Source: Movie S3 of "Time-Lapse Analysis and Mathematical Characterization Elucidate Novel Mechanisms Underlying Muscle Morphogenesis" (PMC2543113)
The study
The authors use time-lapse imaging, cell transplantation and shape measurements to study how fast-twitch muscle fibers form in zebrafish embryos, and test what the basement membrane protein laminin does in it.

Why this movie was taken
To follow the shapes of single cells over time. Wild-type cells filled with fluorescent dextran were transplanted at the blastula stage into unlabelled host embryos, so only scattered cells are visible. Time-lapse data were collected from about 20 hours post fertilization on a Zeiss ApoTome; each time point is a projection of a z-series. The dextran fills the whole cell; display colours (blue, grey) are probably pseudocolour. The first section is titled as short fast muscle precursor cells, with yellow arrowheads added by the authors; a later section shows grey cells. Side view, anterior left, dorsal top in the related figure. Frame interval and scale are not given. Unsure: the printed S3 caption describes fixed cells, but the title in the frames and the main text indicate live time-lapse; whether the grey section is live is not confirmed.

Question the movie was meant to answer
How do the shapes of individual fast muscle cells change over time, if at all?

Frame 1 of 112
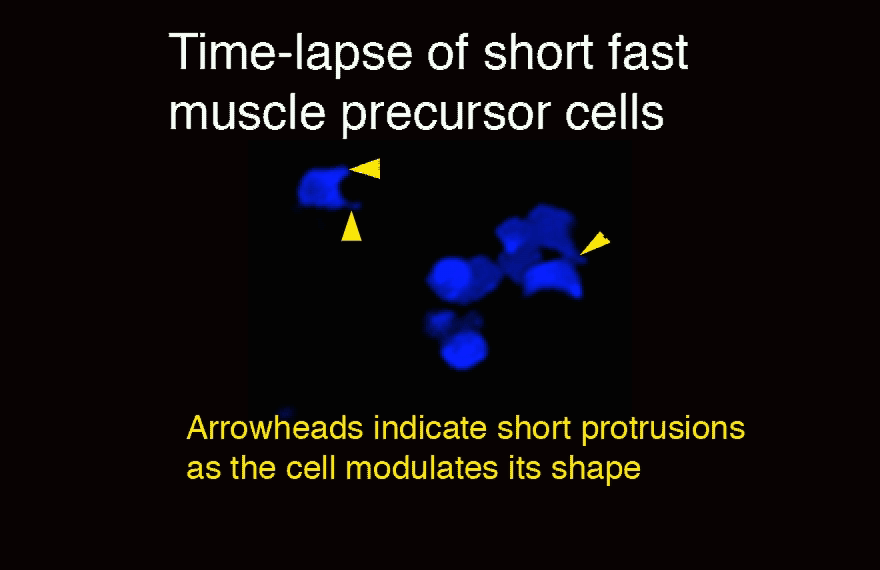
Fast-twitch muscle in the zebrafish trunk is built from somite cells that begin short, elongate along the head-to-tail axis and, as other work shows, anchor their ends to the matrix at the somite boundaries before or while fusing into multinucleate fibers. Elongation needs actin-driven protrusion and traction on neighbours or matrix. Laminin, a basement membrane protein that cells bind through integrins and dystroglycan, is the study's candidate for influencing this process; this movie asks the prior question of whether individual wild-type precursors change shape at all. Because only the transplanted cells carry dextran, the dark space around them is presumably packed with unlabelled host cells.

The precursors are still short, and no clear common long axis has emerged. Several are nearly round, while others are angular or concave. The isolated anterior cell extends two short protrusions from the corners of its posterior face, flanking a smooth hollow that probably holds an unlabelled neighbour, and a cell in the dorsal-posterior cluster extends another. This mixture suggests cells probing and fitting around one another before stable elongation. Protrusion dynamics cannot be read from one frame, and overlapping cells in the projection may lie at different depths.

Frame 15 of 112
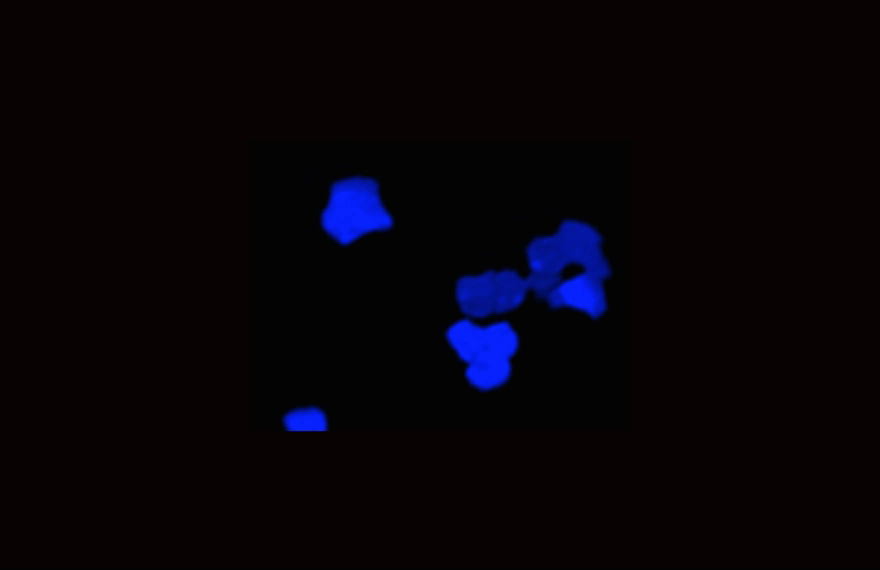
The precursors are remodelling their outlines without committing to elongation, which answers the movie's question early: single cells do change shape while still short. The isolated anterior cell shows it best at first. Its dorsal prong shortens while its ventral prong lengthens into a single finger pointing posteriorly, probably by actin-driven extension on one side and retraction on the other.

The compact polygon that follows is not simply the same cell filling in. A faint second profile appears at its ventral side, brightens over the next time points and nearly doubles the labelled area as the hollow is lost, so a second labelled cell has probably come into view against the first. A small ventral process, marked by the authors' arrowhead, shows at one time point and is gone at the next.

In the dorsal-posterior cluster, the crescent-shaped cell becomes wedge-like, while a gap persists between it and its labelled neighbours, probably occupied by host cells. No cell gains a lasting head-to-tail axis. All the cells shift together posteriorly and ventrally, so this is tissue or embryo movement rather than individual migration. The ventral group brightens while the bright cell of the central group fades, so the imaged depth probably changes, which could alter some outlines.

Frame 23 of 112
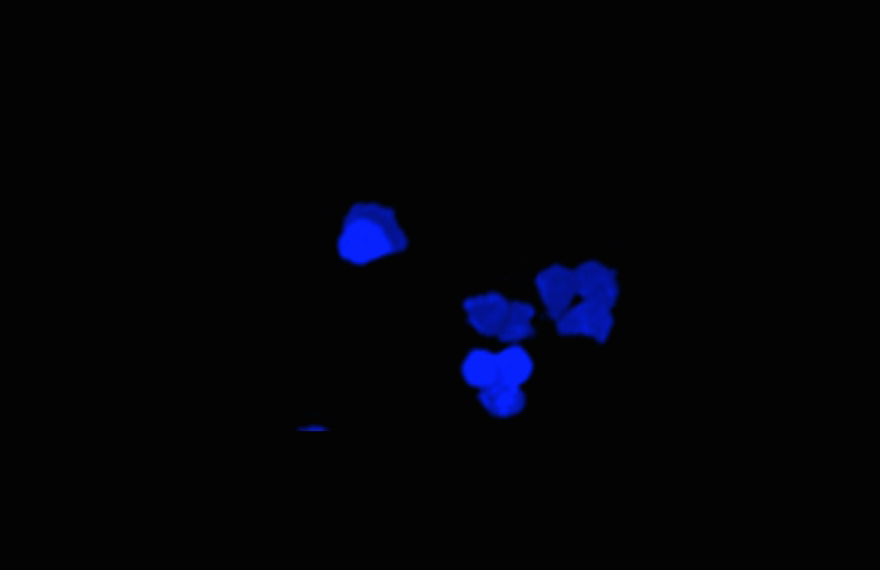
The precursors keep extending and withdrawing short processes, so shape change at this stage is reversible rather than progressive lengthening. The central, weakly labelled group shows this best: a small process, marked by the authors' arrowhead, projects from its posterior-ventral side, is gone as the group becomes compact and nearly round, and then the group spreads posteriorly again. Transient actin protrusions that fail to gain stable adhesion could explain this, although two cells sliding over each other in the projection would look similar.

In the dorsal-posterior cluster, the thin link toward the central group is lost and the internal gap narrows as the cells pack closer, probably displacing or covering host cells. The ventral trio also becomes more rounded and separable. No cell has gained a lasting head-to-tail axis, and the shared ventral drift continues.

The anterior body now resolves into two overlapping labelled cells, a brighter one ventrally and a dimmer one behind its dorsal-posterior edge, so its outline no longer reports a single cell.

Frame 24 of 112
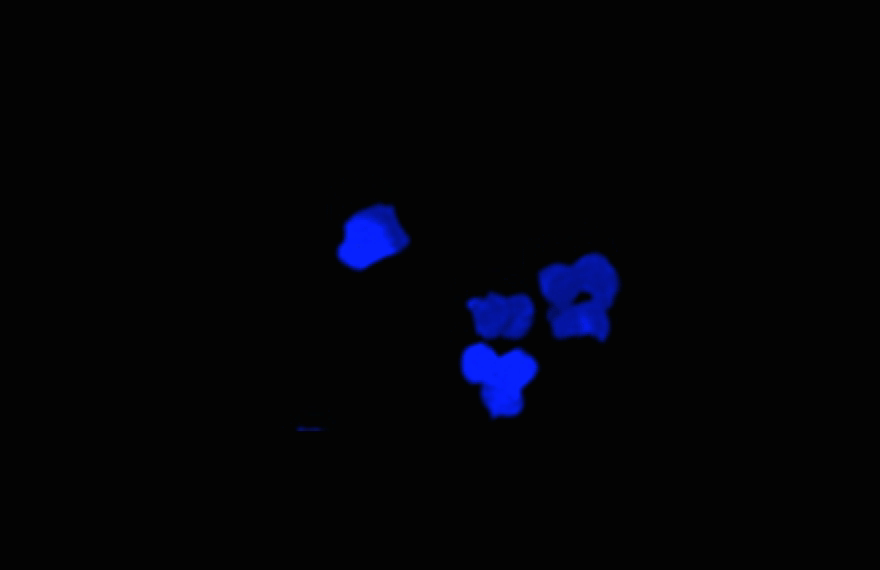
The precursors remodel quickly, changing outline within one time point while keeping roughly the same positions, so the shape changes are local rather than tissue drift. In the dorsal-posterior cluster, the anterior cell loses its ventral taper and becomes blunt, the dorsal-posterior cell rounds up, and the gap between them widens again. The tighter packing I described earlier was therefore temporary, and lasting displacement of a host cell there is less likely.

The ventral trio goes the other way: its smooth, rounded cells become more angular, the posterior one drawing out toward the tail and the ventral one gaining a small pointed corner. In the central pair, the posterior cell loses its ventral-posterior corner, while the anterior cell keeps a small dorsal-anterior knob.

Neighbours rounding and spreading out of step suggests that each cell regulates its own cortical tension and protrusion, probably through actomyosin, though pushing by unlabelled neighbours could contribute. None has adopted a stable head-to-tail axis.

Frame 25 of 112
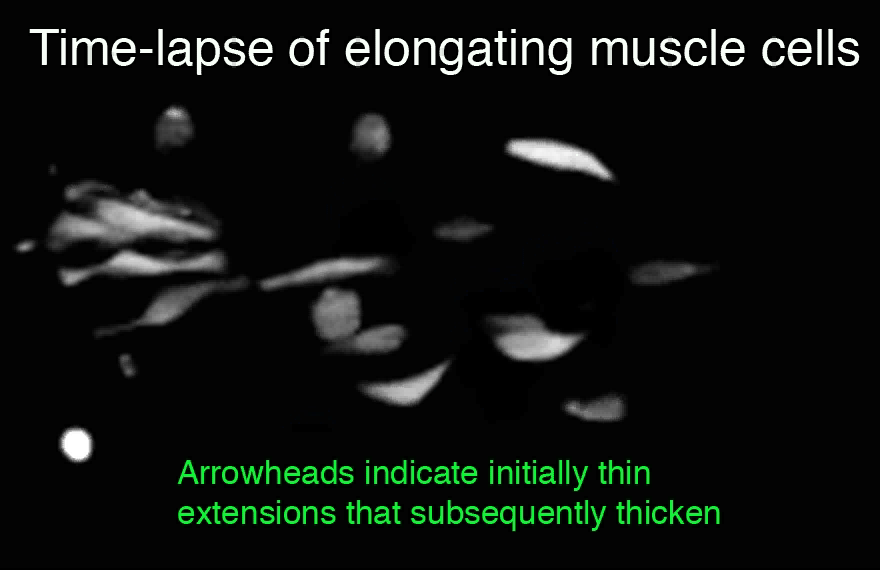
The movie has cut to different cells at a later stage of the same process, so the change from rounded to spindle shapes is not something these precursors did between frames. The new title calls this section a time-lapse, which supports it being live.

Most of these dextran-filled cells are now polarized, lying roughly along the head-to-tail axis with a thick middle and tapering ends. One anterior cell carries a slender process at each end, suggesting bipolar extension. Just dorsal to it, several long cells end at similar anterior and posterior levels, with some ends broadened, as if they have reached the somite boundaries and spread there; the boundaries themselves are unlabelled.

Elongation is not synchronous: a blunt, polygonal cell sits beside spindle-shaped ones, and the posterior cells are generally shorter, perhaps because posterior somites form later. The authors' text says thin extensions later thicken, probably as cytoplasm fills an actin-led process, but one frame cannot show that.

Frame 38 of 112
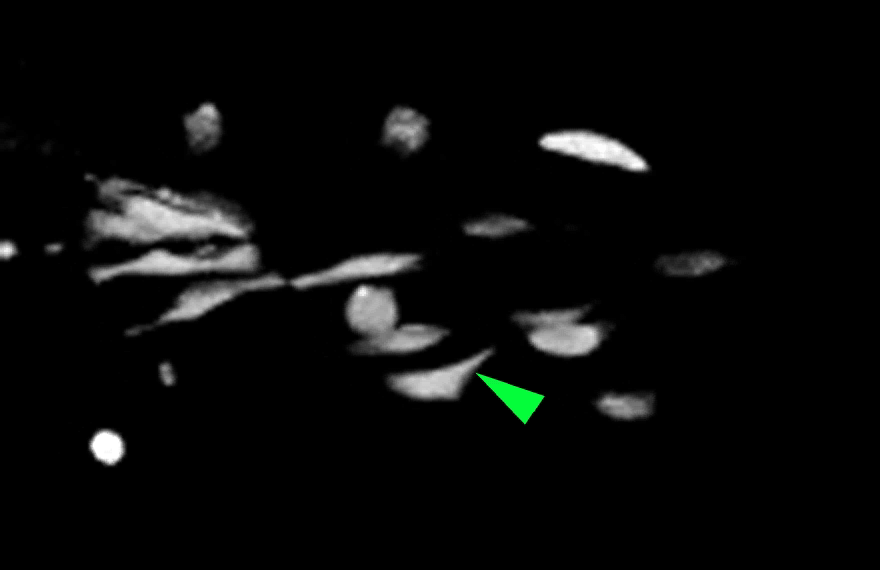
The ventral crescent-shaped cell is now concentrating its elongation at one end. Its smooth posterior taper becomes a thick body with a slender process reaching posteriorly and dorsally, marked by the authors' arrowhead, and the cell gains a little length. Actin-driven protrusion ahead of most of the cytoplasm would explain this, although the body pulling in around a tip already held in place would look similar. The thickening has not yet happened.

Just posterior to it, the brighter cell of an overlapping pair loses its posterior point and rounds, while its dimmer partner becomes longer and thinner, so elongating cells still retract. The polygonal cell also rounds up, which could reflect rising cortical tension; no division is visible. The long anterior cells keep their shape and aligned ends, as expected if anchored at somite boundaries.

Because the same cells reshape between time points, this section is indeed live. Their shared posterior shift is tissue or embryo movement.

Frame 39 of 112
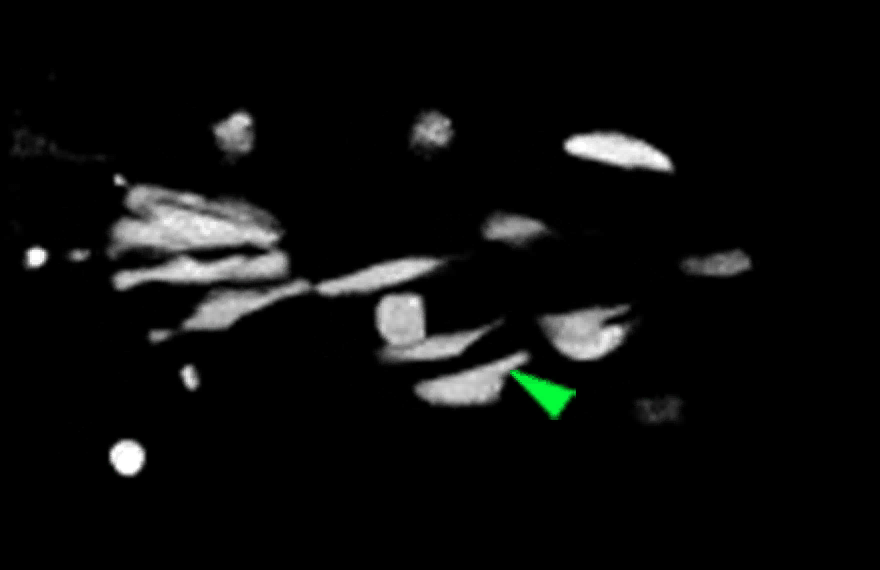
The ventral arrowhead cell now advances its posterior process and widens it from a sharp spike to a finger with a rounded tip, lengthening the cell by about a tenth in one time point. A dorsal cell keeps its length meanwhile, so this is real tip advance. The ventral cell's visible area also grows by about a third, but other cells look somewhat larger too as the field brightens, so only part of that is its own. The wider finger is an early sign of the thickening the authors describe. Cytoplasm flowing into an extension whose tip has gained a hold would explain it, though the tip could also be swelling or spreading without adhesion.

The neighbour just dorsal to it, blunt a time point ago, sends out a tapering process in the same posterior-dorsal direction. The spindle cell farther dorsal gains a faint thread at its posterior tip. This shared direction suggests a common cue or target, perhaps the posterior somite boundary, which is unlabelled.

The polygonal cell goes from round to square, so its rounding was brief and my suggestion of rising tension, if right, describes only a transient. In the posterior pair, the dimmer cell broadens over its partner, which now looks concave, probably from overlap as much as reshaping. The long anterior cells keep their aligned ends.

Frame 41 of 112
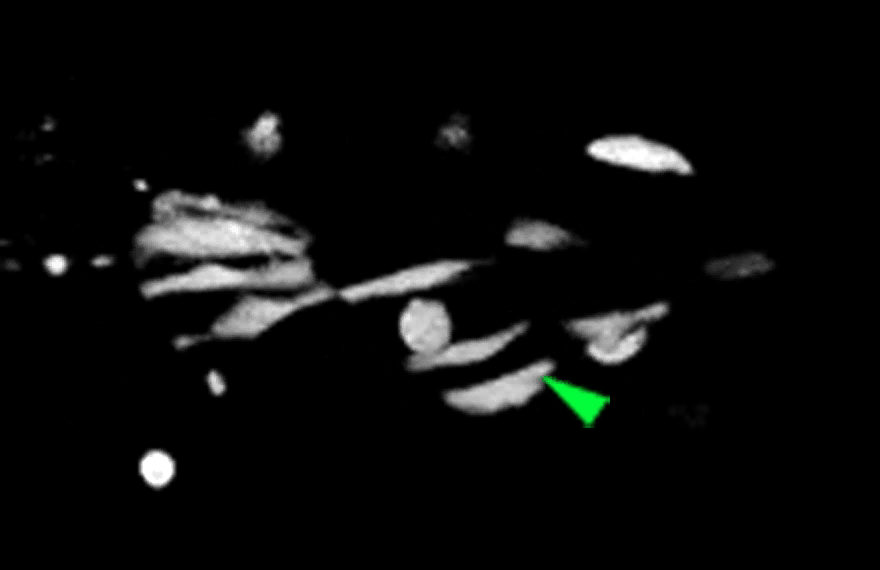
The ventral arrowhead cell is now turning its finger into part of the cell body, the extend-then-thicken sequence the authors describe. The finger widens from its base outward, and the step where it met the body flattens into a slope, while overall length barely changes and both ends keep their places relative to the dorsal neighbour. Cytoplasm moving into a process with an anchored tip fits this well, and makes simple tip swelling less likely; adhesion itself is not labelled. The dorsal neighbour's taper also thickens and blunts without lengthening.

The dimmer cell of the posterior pair is at the earlier step: its posterior-dorsal process outruns the shared tissue shift and gains a rounded tip as its body narrows, so the process may be drawing on existing cell volume. Its partner remains a compact crescent.

The polygonal cell rounds again, so its shape fluctuates rather than progressing toward elongation. The long anterior cells remain aligned.

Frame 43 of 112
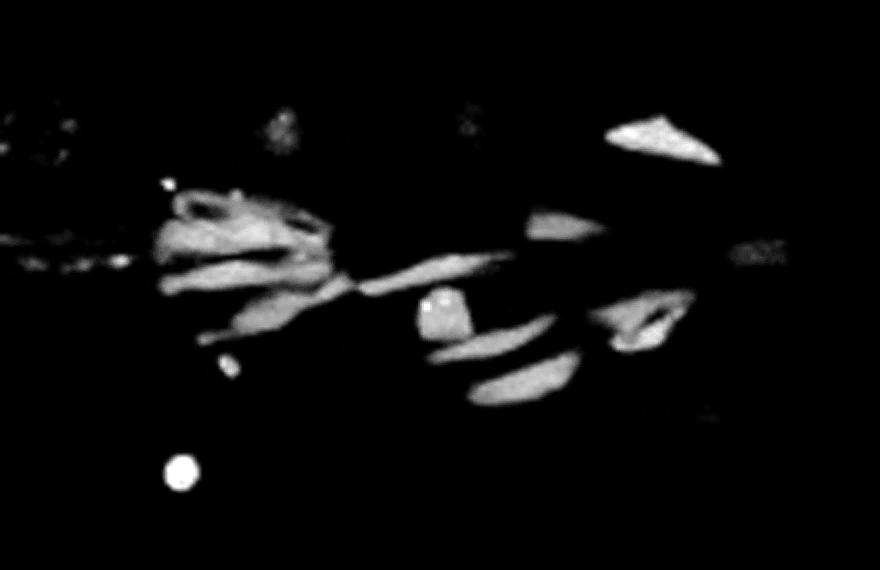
The ventral cell completes its extend-then-thicken cycle: its former finger is fully absorbed into a smooth body that stays broad almost to its blunt posterior end. The cell's length hardly changes, so thickening is a separate step from tip advance, probably cytoplasm filling a process whose tip is held; the adhesion remains inferred.

The bright crescent of the posterior pair now starts the earlier step. It sends a process posteriorly and dorsally, beyond the shared tissue shift, until its tip lies near that of its dimmer partner. The partner's own process widens from its base while its tip only keeps pace with the tissue. Convergence on a similar level supports a common cue or boundary, though one cell could be guiding the other. The gap between them probably holds an unlabelled cell.

The polygonal cell flattens against its ventral neighbour, and the bright dorsal-posterior cell gains a dorsal corner, so sideways remodelling continues. The long anterior cells keep their aligned ends.

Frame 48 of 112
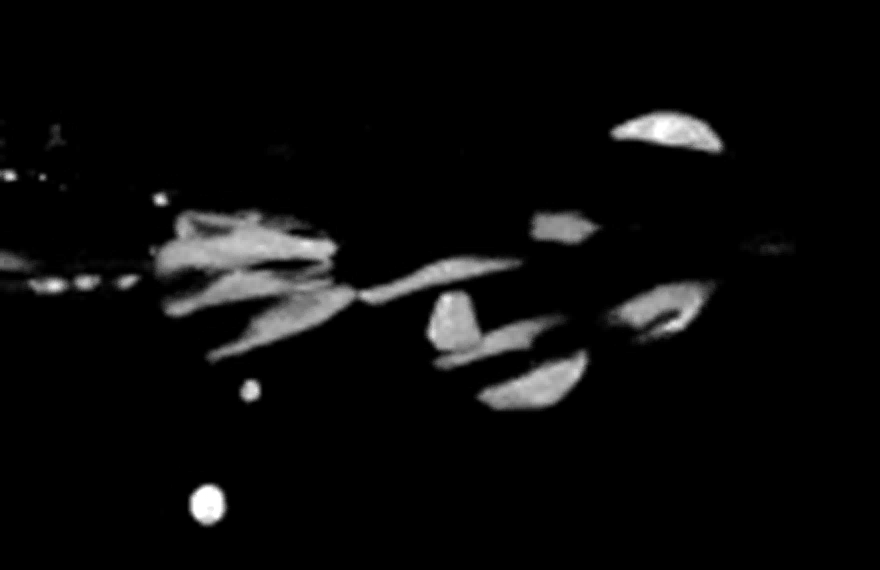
The anterior cell with a slender process at each end appears to thicken its posterior neck into the body, although the evidence is weaker than for the earlier ventral cell. Its neck is still slender for most of the interval and fills mainly in the last time point, when the whole field brightens and total labelled area rises by about a quarter. A change in imaged depth or an overlapping cell could therefore supply part of the apparent thickening. Its anterior process first becomes a smoother taper, stays thin, then widens at its base in the same step. If the change is real, cytoplasm is probably redistributing between held ends, because tip-to-tip length barely changes. The posterior tip stays beside the anterior tip of the next spindle cell as both reshape, as expected if the two meet at an unlabelled somite boundary. That neighbour's faint posterior thread also becomes thicker.

Other cells still remodel reversibly. The dorsal-posterior cell loses its dorsal corner and arches into a smooth crescent, the small blunt cell shortens its posterior point, and the polygonal cell stretches dorsoventrally. The ventral cell and the posterior pair shrink and dim together, then recover together, so a depth change explains these two better than retraction and regrowth.

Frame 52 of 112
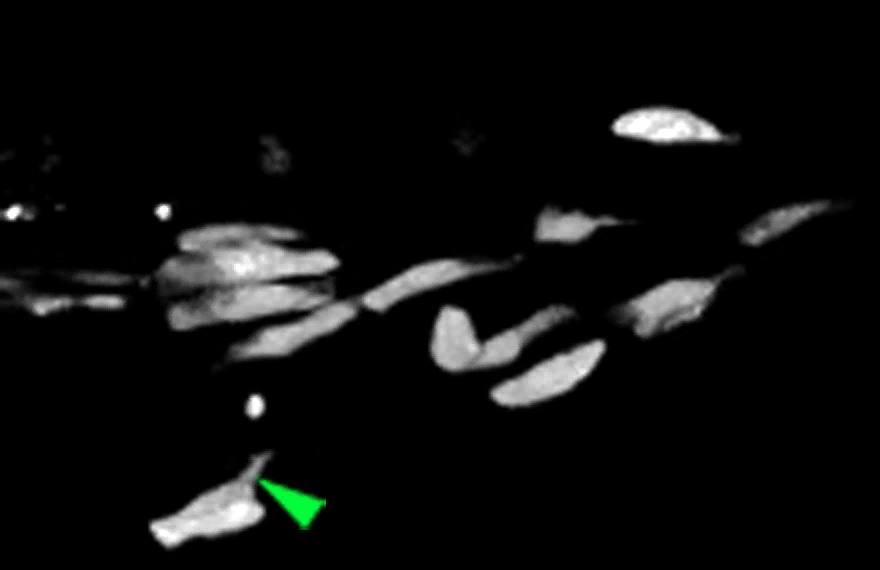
Several elongating cells now carry fine posterior processes, the first step of the extend-then-thicken sequence. The small blunt cell draws a thread from its posterior point, the dorsal-posterior crescent gains a short spike, and the posterior pair acquires a thin posterior-dorsal tip. Actin-driven protrusion toward a shared cue or boundary fits, but many of these threads become clear together, and a far-posterior cell brightens into view, so a change in imaged depth probably reveals some of them.

The arrowhead cell far ventrally has probably also come into view. Faint pieces appear beside the round, bright body while that body is still round. One time point later a spread cell, covering about three times the area, lies in its place, and its dorsal-posterior process then lengthens into a slender finger. A rounded cell respreading, perhaps after mitosis, remains possible, but the body had stayed round throughout this section while drifting ventrally relative to the muscle cells, and no division is resolved.

The bipolar cell's anterior process mostly fades, with a faint remnant in place, so retraction is uncertain. Its posterior tip still meets the neighbouring spindle. The cell beside the polygonal one loses its anterior foot while its posterior process becomes finger-like.

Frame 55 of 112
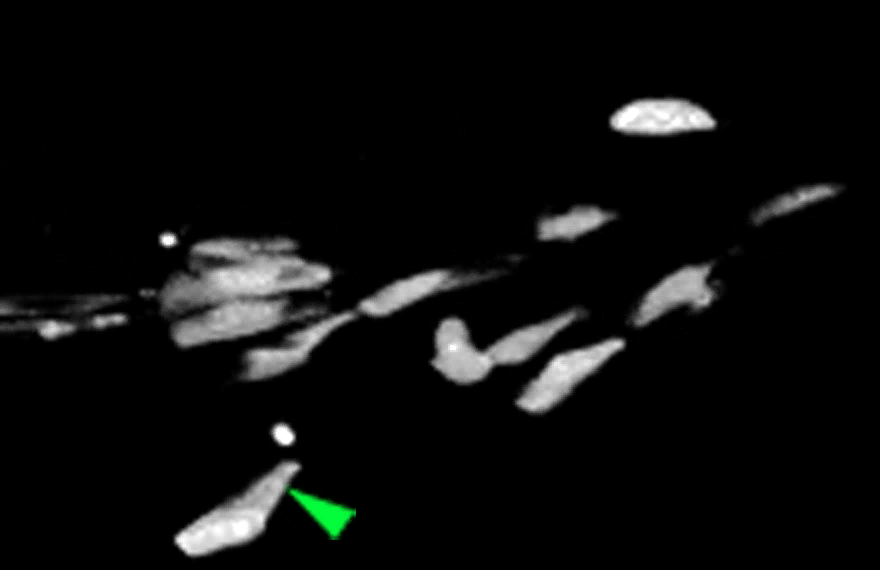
The far-ventral arrowhead cell now repeats the extend-then-thicken sequence, so it is not peculiar to the earlier ventral cell. Its thin dorsal-posterior process fills from the base, slowly at first, and then in the last time point the step where it met the body becomes a broad, continuous taper with a blunt tip. Overall length hardly changes, as expected if cytoplasm moves into a process whose tip is held; adhesion remains inferred.

Thickening is not always permanent, which revises my account of the bipolar cell: its filled posterior neck narrows again and its anterior end becomes notched, yet the posterior tip still meets the next spindle. That contact may outlast shifts in cell volume. The polygonal cell becomes waisted with an anterior point, but no division is resolved.

The small blunt cell's thread first thickens, then its tip disappears, and the dorsal-posterior crescent loses its spike. Because other faint structures disappear in the same step, a depth change may explain some apparent retraction.

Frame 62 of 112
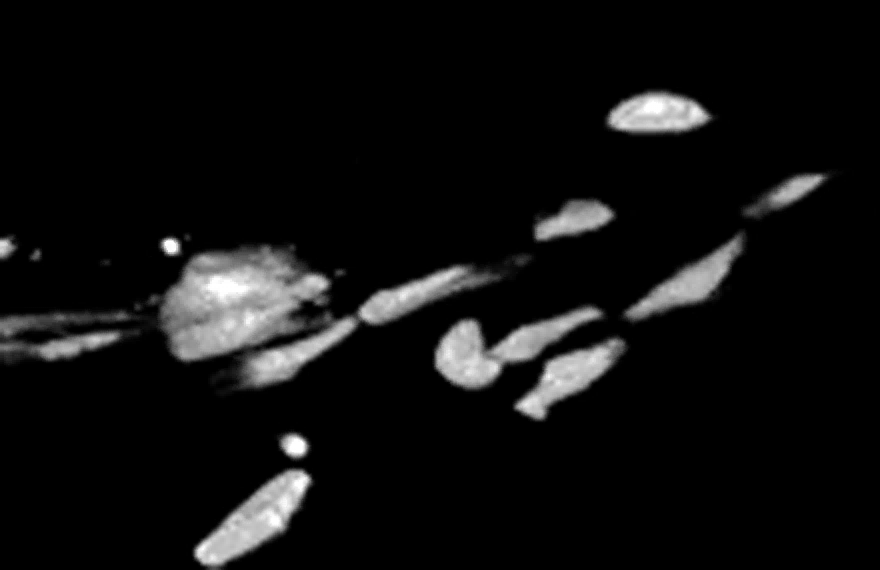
The extend-then-thicken sequence now completes in two places, although fewer new moments are shown than it seems: frames 58–60 replay frames 55–57, so the cells' brief return to earlier shapes is not biological reversal.

The far-ventral cell fills its former process until it is nearly uniform in width, with no clear gain in length, as expected if cytoplasm is redistributing toward a held tip. The posterior pair shows both steps. A thin posterior-dorsal process becomes clear within one time point, reaching close to the far-posterior cell, and is already broader at the next. By the two new time points after the replay, one smooth spindle remains with its tip near the same level. The ragged ventral-posterior lobe disappears meanwhile; retraction, overlap or fusion could merge the two outlines, and dextran in both cells cannot distinguish them.

The bipolar cell's posterior neck widens again while keeping its contact with the next spindle, so volume may shift back and forth behind a stable tip. The whole field also brightens across that last step, with labelled area up by about a fifth, so some of this late filling may come from a depth change.

Reversible remodelling continues: the polygonal cell loses its anterior point and rounds into a kidney shape, without dividing, and the ventral cell narrows to an anterior foot. The long anterior cells blur together but keep aligned ends; this is not evidence of fusion.

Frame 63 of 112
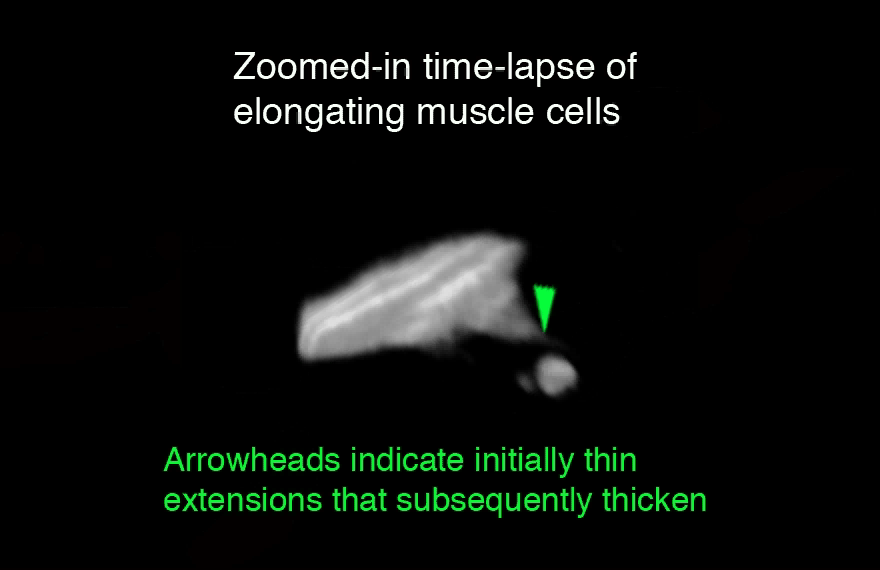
The movie cuts to a zoomed-in time-lapse, so the new shapes are not something the previous cells did between frames. It may show a different group of cells, or an earlier group enlarged.

Several dextran-filled cells lie side by side and appear further along at one end than the other. Their presumed anterior ends finish together along a nearly straight edge, as expected if they have reached and attached to a somite boundary, which is unlabelled. Their posterior ends are uneven: the dorsal ones end bluntly, while the ventral-posterior margin draws out into the thin extension marked by the arrowhead, close to a small round cell or fragment. A second, fainter wisp leaves the ventral side.

The extension is probably an actin-led process still seeking a hold. The title says such extensions later thicken, but this frame shows only the thin stage. Streaks along the group probably mark overlapping cells, so neither cell number nor fusion can be judged.

